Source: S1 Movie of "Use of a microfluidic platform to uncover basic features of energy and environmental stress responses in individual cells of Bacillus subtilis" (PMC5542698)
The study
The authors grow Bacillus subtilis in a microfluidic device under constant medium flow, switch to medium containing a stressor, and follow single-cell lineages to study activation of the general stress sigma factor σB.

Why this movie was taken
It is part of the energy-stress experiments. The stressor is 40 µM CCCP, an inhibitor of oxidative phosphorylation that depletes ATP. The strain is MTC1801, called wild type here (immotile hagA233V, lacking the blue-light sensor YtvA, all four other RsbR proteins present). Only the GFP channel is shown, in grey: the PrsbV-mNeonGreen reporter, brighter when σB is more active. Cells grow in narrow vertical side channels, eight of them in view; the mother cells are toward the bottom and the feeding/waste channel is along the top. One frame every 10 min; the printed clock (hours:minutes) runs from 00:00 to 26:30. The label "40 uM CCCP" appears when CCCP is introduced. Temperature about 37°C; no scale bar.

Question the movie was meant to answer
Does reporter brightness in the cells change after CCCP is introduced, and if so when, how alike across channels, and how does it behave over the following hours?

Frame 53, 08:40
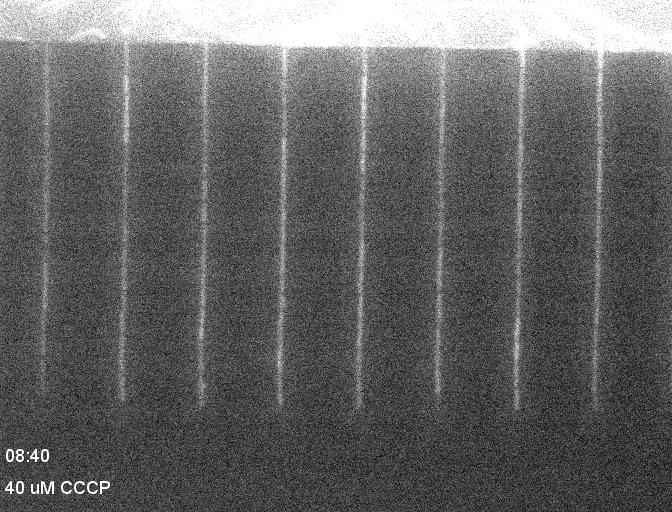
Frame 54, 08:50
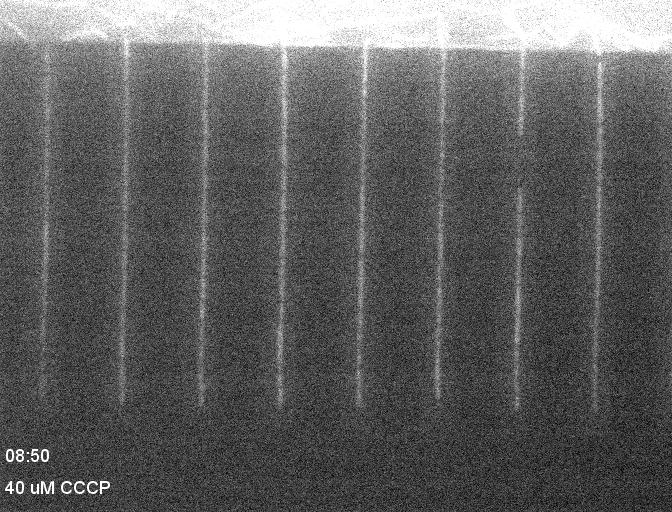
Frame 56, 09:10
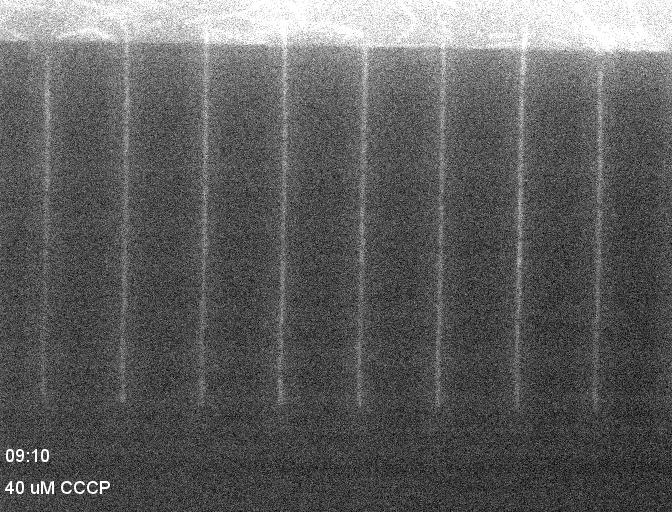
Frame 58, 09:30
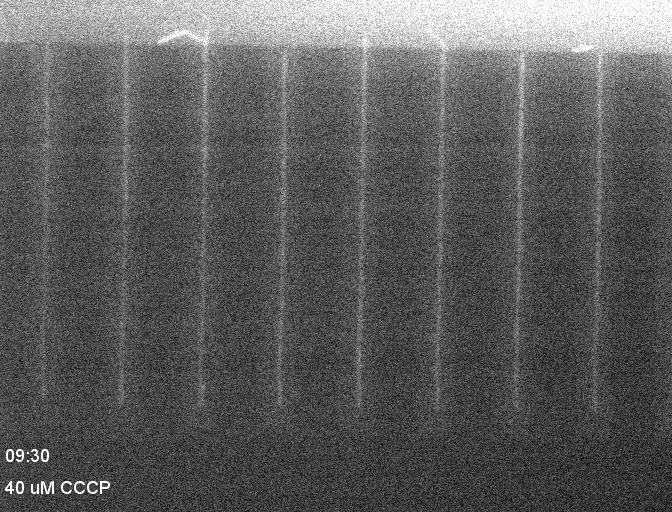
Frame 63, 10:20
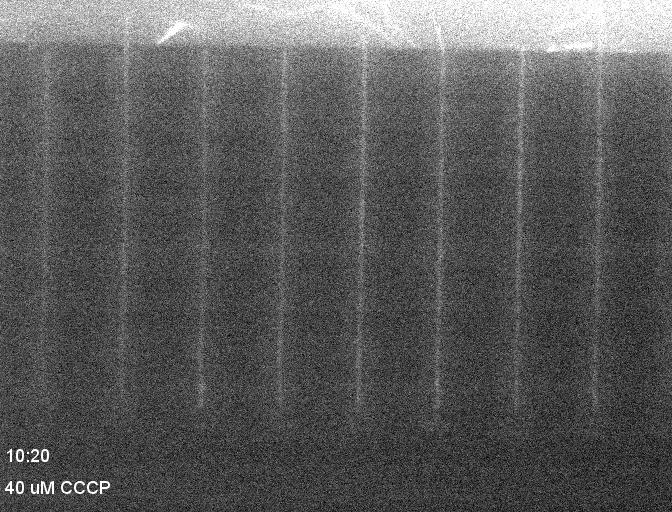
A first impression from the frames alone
Weak second σB activation about 80-90 minutes after the main peak. Frames: the decline halts from 09:30 to 09:50 at about a quarter of the peak rise, new bright stretches appear near closed ends, and the decline then resumes. Bright stretches still move outward about 1.35-fold per 10 min, so without synthesis the reporter should lose nearly half its concentration in 20 min. Inference: many cells make reporter again at about the same time, like a damped echo. New RsbW from the σB-controlled operon, with delay, or a second dip in ATP could produce this. The stronger repeated pulses noted in the matched 55 µM movie make a dose-dependent oscillation plausible.

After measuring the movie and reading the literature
Small second stress pulse after uncoupler addition
About 80-90 minutes after their main response to an energy poison, bacteria near the closed ends of seven of eight channels in one movie briefly make a little more stress reporter; the paper's own average curve shows this bump, and its cause is untested.

The cause of this event cannot be settled here. Growth in the ΔrsbP control, the key test, could not be tracked, and there is no record of ATP or of delivered CCCP.

The event itself is real but small. After 40 µM CCCP, Bacillus subtilis switches σB on once and then dilutes the reporter by growth. The decline pauses at 09:30-09:50: mean file brightness is 182, 169, 171, 163, 149 over frames 57-61. Near the closed ends it rises by 16 ± 8 units from frame 58 to 59 in 7 of 8 files; 0 of 122 quiet steps are as large, though across files this is only about 2 SEM. Synthesis corrected for dilution rises there by 20.5 ± 4.8, about 15% of the first burst, against a largest chance value of 8.3. File 1 shows nothing, and neither the mid-file nor the open end rises. Image width and background are steady.

The paper already plots it: a bump in Fig 2C and in the curated S2A mean (29 lineages), only a shoulder in the full set of 53. The text I read does not mention it.

Three causes remain. A second outside hit (about 40%) draws on the larger pulses: in all 5 measured in three movies, file elongation slows during synthesis, in 8, 7 and 6 of 8 files for the three 55 µM pulses, and the 25 µM pulse starts in frames where the feed is visibly disturbed. But slowing was not shown to precede synthesis, and at 55 µM pulse 2 synthesis had already begun when elongation was barely measurable. A feedback echo through RsbW (about 25%) fits published models and is not excluded. An intrinsic energy oscillation is about 15%.

Several results go against the outside-hit reading for the bump itself. No elongation pause is seen at frames 58-60, where tracking is poor. The feed-channel mat clears just before the bump, but the same loss of structure at frames 64-65 is followed by no synthesis, and other feed jumps precede no pulse. The bump is strongest farthest from the feed. S2B shows no slowing at 40 µM, though its window is coarse.

What is seen is a small closed-end bump in one movie, supported by the paper's averages. What is untested is why. Dye in the CCCP line and growth from the authors' mNeptune images, including ΔrsbP, would decide.

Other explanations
1. Delayed RsbW feedback echo, about 25%. For: models of the circuit give pulses and oscillations; no pause at the 40 µM bump. Against: large later pulses at 55 µM coincide with slowed elongation (3 of 3), which an echo does not predict by itself; spacing is irregular (110, then about 50 min). Untested.
2. Cell-intrinsic oscillation of energy state, about 15%. It would give pauses and pulses together. Against: visible feed disturbance at 25 µM, and no pause at the bump. No ATP data.
3. Independent stochastic pulses or weak selection of frames, about 8%. Closed-end rise is only about 2 SEM across files in the single step, but 7 of 8 files agree and the paper's curated average has a bump.
4. Slower dilution alone, about 5%: cannot make the closed-end signal rise, but could add to the plateau.
5. Focus or display artefact, about 3%: width and background steady; effect is position-specific.
The remainder (about 4%) is left unassigned. A growth cost of σB is an unlikely source of the 55 µM pauses, since elongation recovers at high reporter, but it was not tested in ΔrsbP.

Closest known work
PMC5542698 (source, opened in parts) is nearest: it plots the 40 µM bump without comment and reports the 55 µM peaks. Left as new: only the measured location (closed ends) and the coincidence of large pulses with slowed elongation in three movies.
PMC5207722 (opened at search passages): ultrasensitive negative feedback model of σB pulsing; same circuit, no CCCP data on growth pauses seen.
PMC10431680 (opened at search passages): model moving from single pulse to stochastic pulsing to oscillation; theory for rival 1, not this case.
PMC7031267 and PMC10900884: search abstracts only, not opened.

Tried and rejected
Elongation in ΔrsbP and DMSO files: pooled correlation about 0.05, peaks at 1.00, so unmeasurable. Elongation before stress in 40 and 55 µM: weak (pooled 1.39 and 1.34, correlation 0.04-0.08), so the pre-stress reference is poor. Shared illumination as a sign of simultaneous recording: no correlation above 0.25, uninformative. Feed-channel clearance as a predictor of pulses: failed at 40 µM frames 64-65 and 128 and at 25 µM frames 50-52.

